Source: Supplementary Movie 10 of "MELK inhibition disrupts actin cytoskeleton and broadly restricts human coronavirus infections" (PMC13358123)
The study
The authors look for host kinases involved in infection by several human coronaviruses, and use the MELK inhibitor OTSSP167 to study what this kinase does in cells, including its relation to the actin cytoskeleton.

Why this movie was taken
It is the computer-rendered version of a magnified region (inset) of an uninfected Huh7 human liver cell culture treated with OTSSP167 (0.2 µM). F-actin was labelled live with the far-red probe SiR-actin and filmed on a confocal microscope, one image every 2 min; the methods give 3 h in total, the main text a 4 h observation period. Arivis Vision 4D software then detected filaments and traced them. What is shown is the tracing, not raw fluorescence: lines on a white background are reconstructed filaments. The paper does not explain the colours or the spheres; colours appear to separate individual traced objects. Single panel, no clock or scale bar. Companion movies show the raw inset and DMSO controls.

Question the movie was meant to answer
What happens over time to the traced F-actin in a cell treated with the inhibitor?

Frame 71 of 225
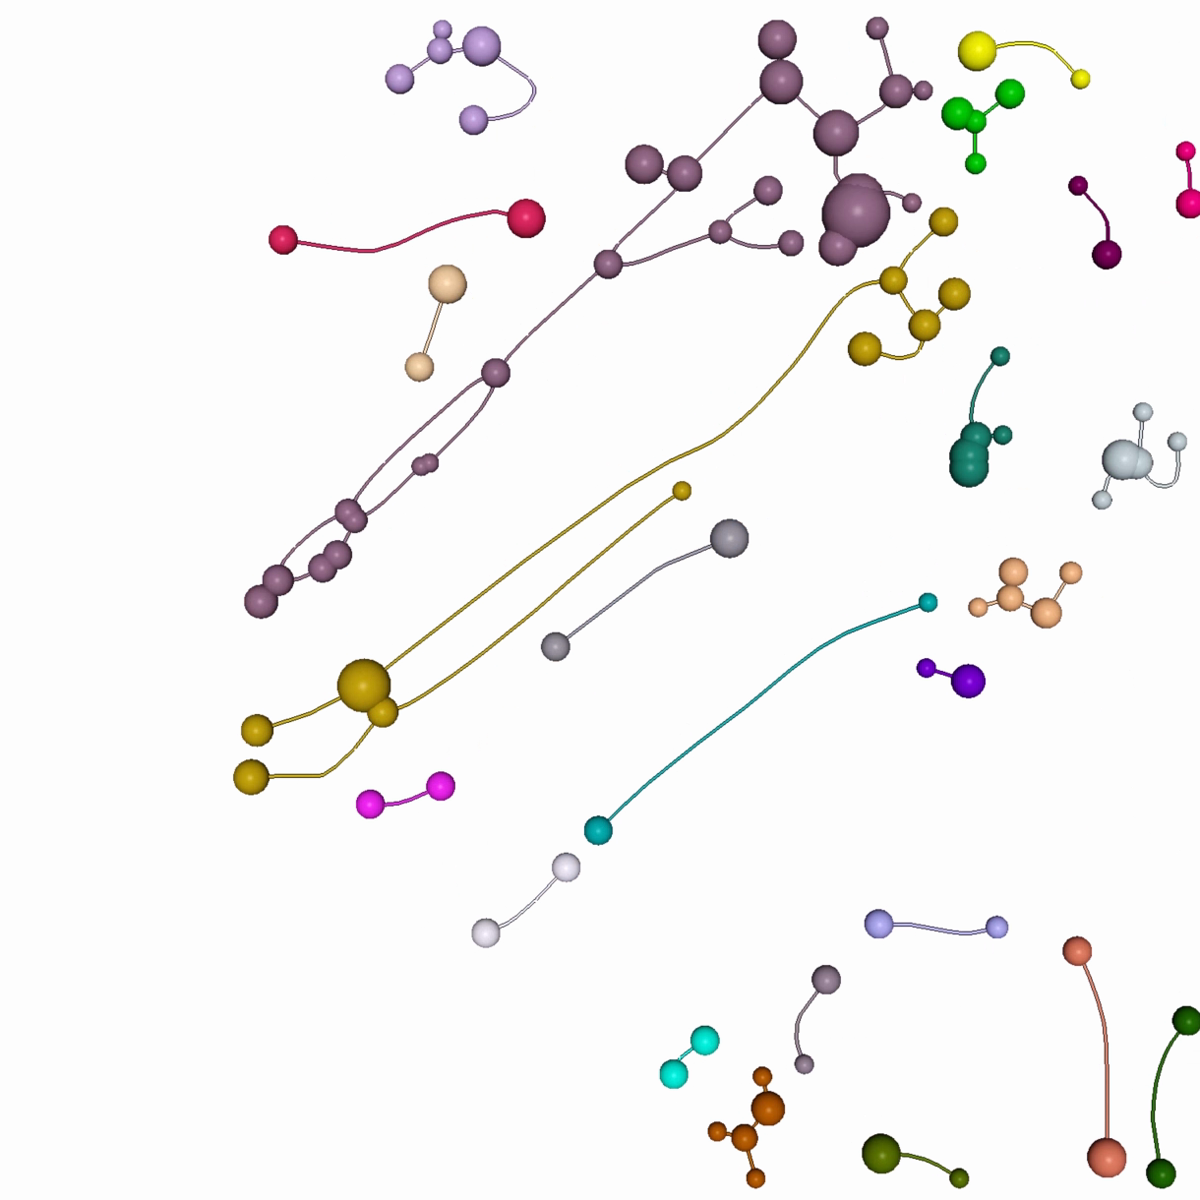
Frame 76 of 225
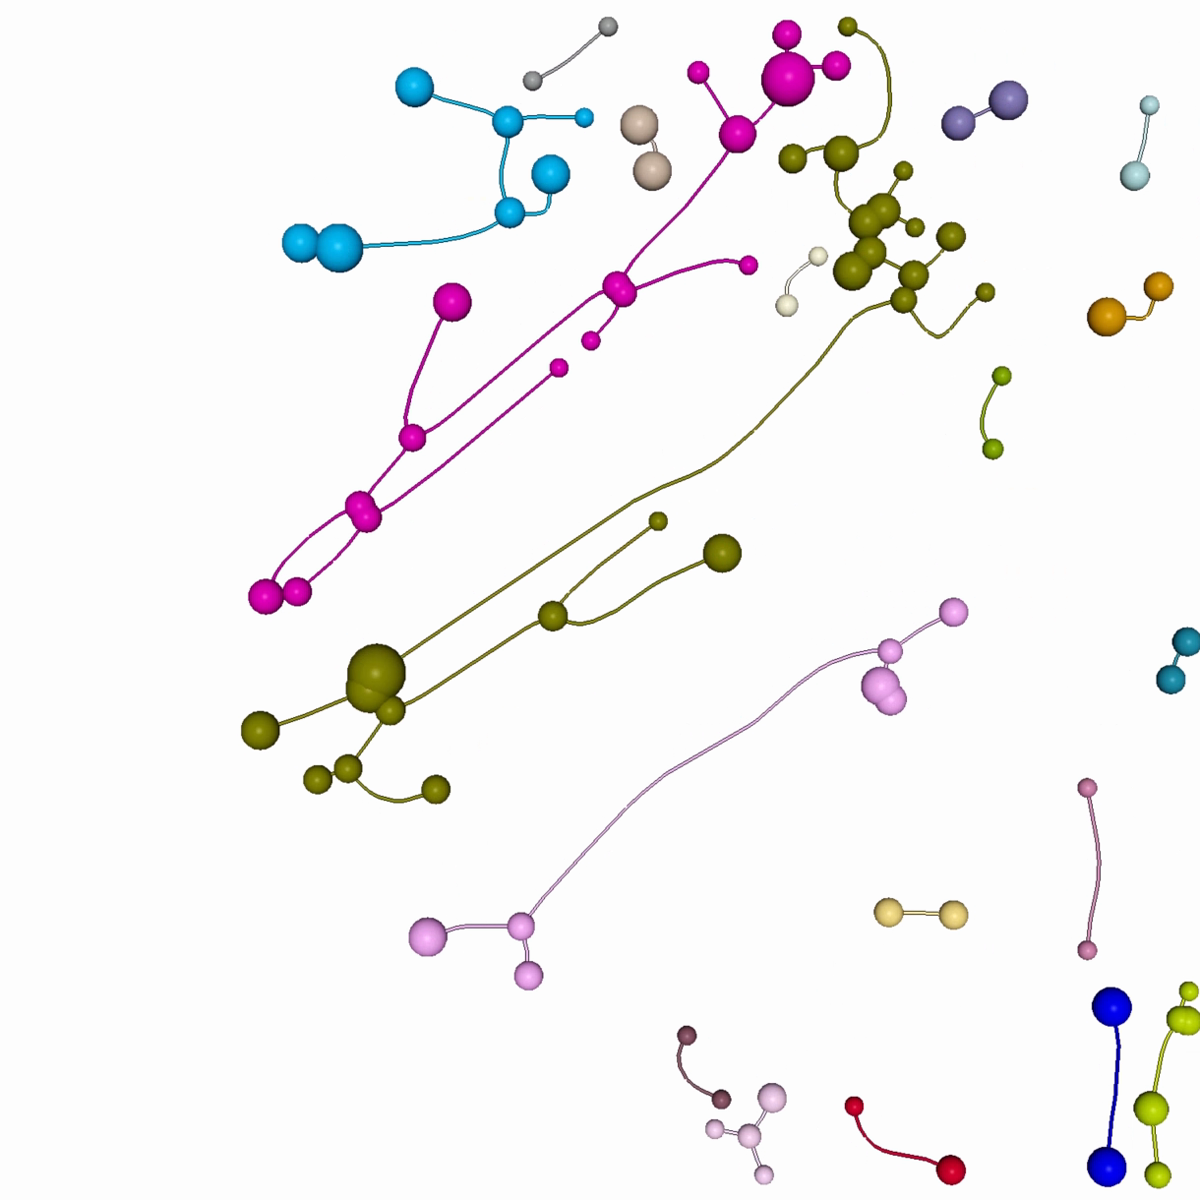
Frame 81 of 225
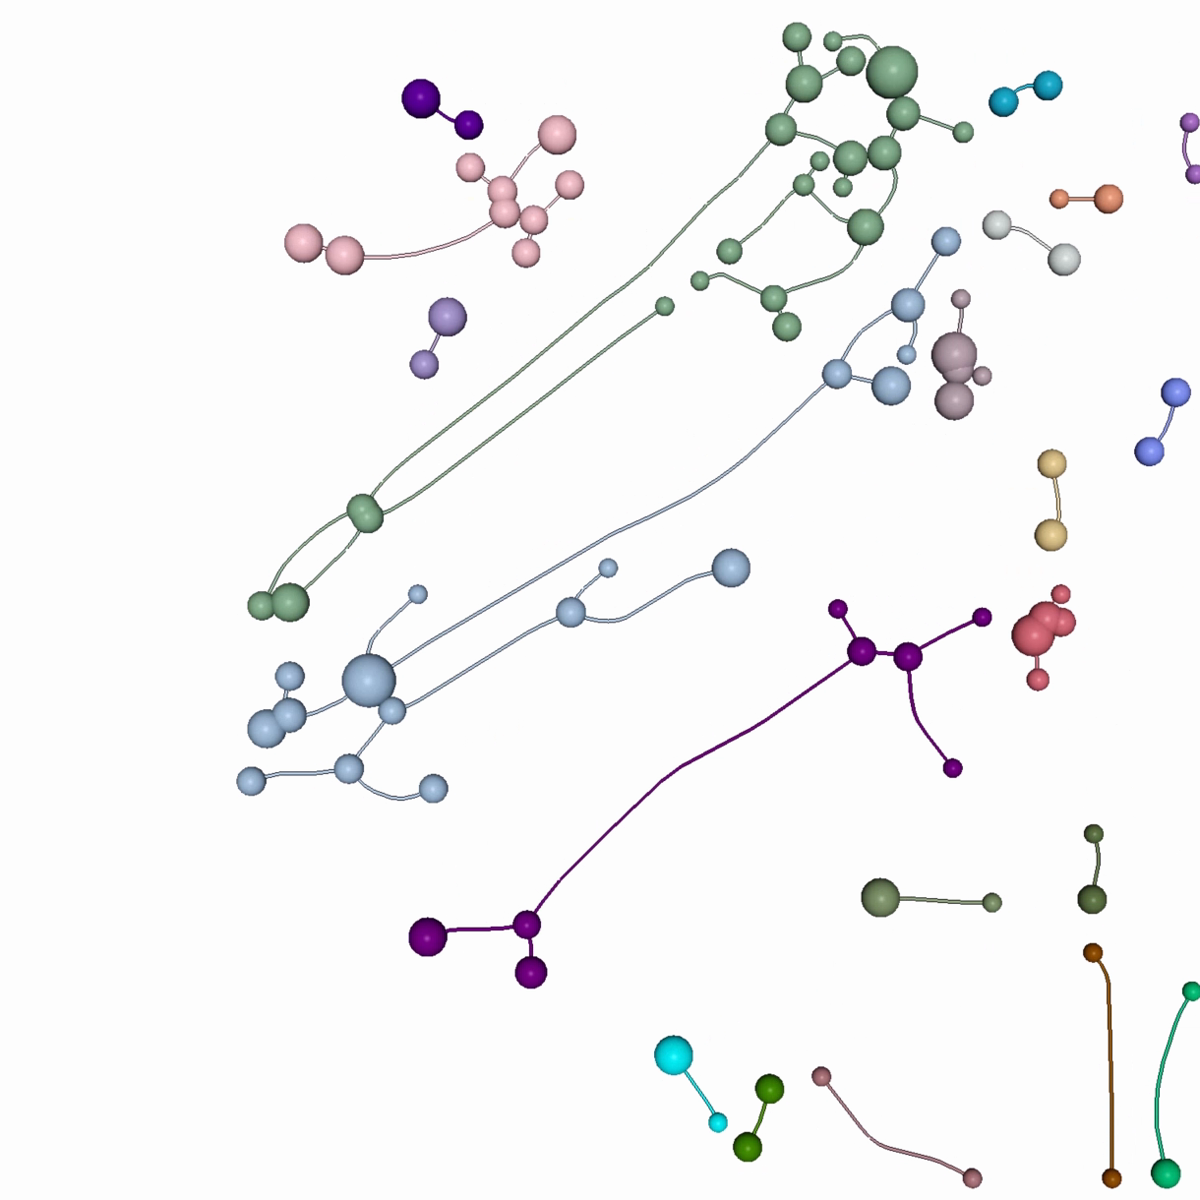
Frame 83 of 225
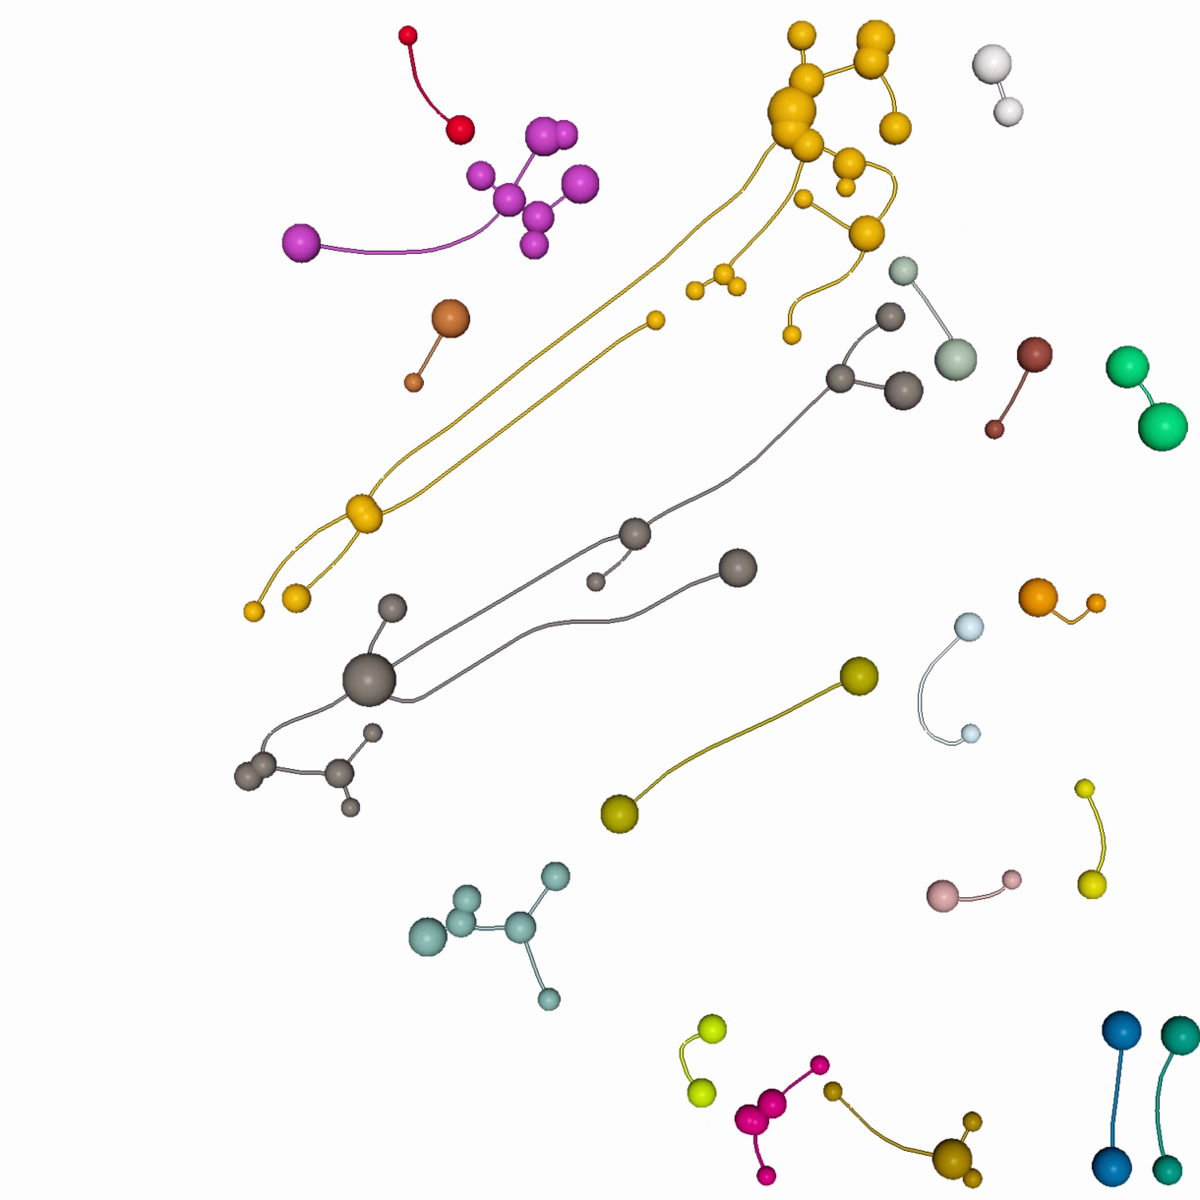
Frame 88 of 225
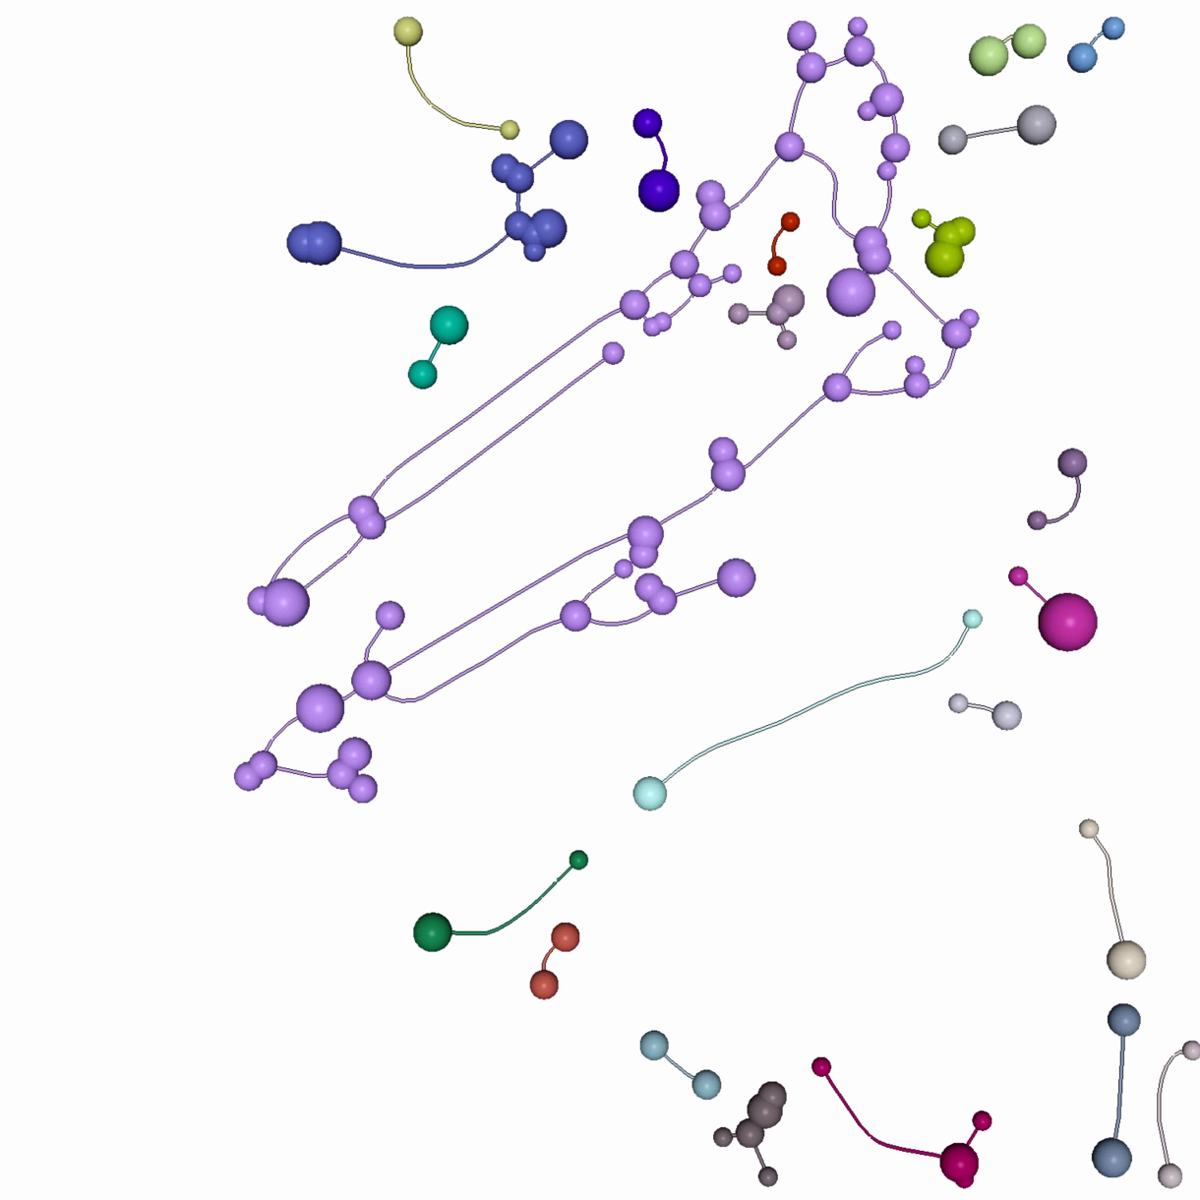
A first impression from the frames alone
A bend stays where the pair's inner fork used to be, and a small node returns beside it. Frames: the lower pair's fork is traced at nearly one place through frames 49-67. When it is lost by frame 71, the surviving upper member has a bend at about the same place. The bend remains, with a small overall shift, to the end. Nodes with a short stub reappear at or just inward of it at frames 88, 96-109, 149, 199 and 218. Established knowledge: an unbranched fibre under tension with free sides should straighten, so a lasting bend needs a lateral attachment, an obstacle or low tension. Inference: the former junction may persist as a dim side attachment or a local adhesion, a kind of structural memory that the trace topology hides. The notes track links but not this shape.

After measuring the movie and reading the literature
Actin bundle stays kinked where two fibres met
In one drug-treated liver cell, one actin bundle keeps a bend of about 15 degrees for two hours near the place where two fibres met; the fibres then lay so close together that the tracing software drew the fork further out, and what holds the bend was not tested.

In one bundle of one treated cell the bend is real, but the vanished fork is mostly a matter of resolution. What holds the bend was not tested: no tension readout, laser cut, adhesion marker or second bundle is available.

The tracing's 90 distinct images match raw images taken every 2 min and lie on the fibres. In the raw, the lower left pair is a bright arched fibre above a straighter one. At 40-50 min they meet near their inner ends and continue as one steep stem into an actin mass. The stem then swings from about 64 to 45 degrees, the arch flattens, and the spacing between fibres shrinks below what can be separated, from the old junction outward: the last resolved point goes from x 376 to about 356 px. From frame 83 the tracer most often puts its node at this outer fork; nodes at the bend appear in 7 of 63 time points. Whether the fibres truly bond is inferred.

The bend lies at the inner end of the closed part, 0.5-1 µm inward of the last traced fork. In the last 72 min it turns by a median of 15 degrees, range 9-18, with 0.2 µm scatter. Leaving out the bend and its spot gives nearly the same turn.

A fixed side attachment fits poorly. The region moved 1.4-1.8 µm between about 56 and 70 min and about 0.4 µm more by 100 min, while the field moved little. About 3 px of the first move was shared with the outer fibre. The one visible stub is on the side where pulling could not hold the bend (inference), and no fibre shows on the other side. A later adhesion stays possible, since the position is steady afterwards.

Against a special status for this bend: a comparator in the same cell could not be measured reliably after 80 min. In the one DMSO fork examined, a bent member straightened from 17-24 degrees (depending on end trimming) at frame 37 to 3 degrees at frame 64, then read 5-8. That is about 45 min if its display rate matches the treated inset, which I did not check. A side fibre at its apex was seen before but not after flattening, which actually favours attachments holding bends in that cell. One example of each cannot assign a drug effect, and SiR-actin may itself stabilise filaments (established knowledge).

The paper plots total length and intensity only; Supplementary Fig. 7 does not show this experiment. Lateral fusion from connection points is known. I judge this a small new case of ordinary bundle merging.

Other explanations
1. Pinning by a local adhesion or dim side attachment (first reader's idea), about 20%. Against: the bend region moved 1.4-1.8 µm between about 56 and 68-70 min, then 0.4 µm more by 90-100 min, with little field shift, so it was not fixed to the glass then. The only visible side stub is on the upper side, where the arms' own pull would act (force balance inferred). Averages of up to 36 time points show no fibre toward the lower right. For: in tp54-90 the position is steady to 0.2 µm; in the DMSO cell a side fibre is seen at the apex while the arch is bent and not after it flattens (by eye). A late adhesion or out-of-focus link is not excluded. 
2. Shape memory or plastic set as a distinct cause, about 10%: the stem's end direction alone may suffice. 
3. Trace artefact or spot pulling the line, under 3%: the bend is in the raw and survives omission of the spot. 
4. Stage drift: explains the step near tp52-53 only.

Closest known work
PMC4714978 (opened, passages): actin arcs fuse laterally into thicker bundles in U2OS cells, often starting at connection points; dorsal fibres bend at their proximal regions after AMPK/PKA inhibitors. Same: bundles coming together from a junction, and bent fibres when contractile bundles fail. Differs, and all that is left as new: a roughly 15 deg bend that outlasts closure of a fork for 2 h, in one OTSSP167-treated Huh7 bundle. 
Not opened, search openings only: PMC7877910 (stress fibres by coalescence), PMC4812326 (mechanics of single stress fibres). 
PMC13358123 (opened): the source; reports disassembly, not shape. 
Searches for persistent bends at fibre junctions returned nothing closer.

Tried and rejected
Raw inset Movie 9 as time base: only 37 distinct images, each shown three times, so Movie 7 was used. 
Bend created by the bright spot: rejected by arm fits. Bend as drift: rejected with field and quadrant shifts. 
Upper pair of the same cell as comparator: turn 1.3-9.7 deg for tp20-40, over its outer part only; from tp50 the path jumped onto the cell edge in several frames, so it neither supports nor refutes the bend being special. 
First DMSO fit: the frame 34 path hooked at its end, so its 29 deg is discarded; the ends were trimmed and refitted. 
Hinge fits before tp28 mix in the arch's own bend and are not used for position.

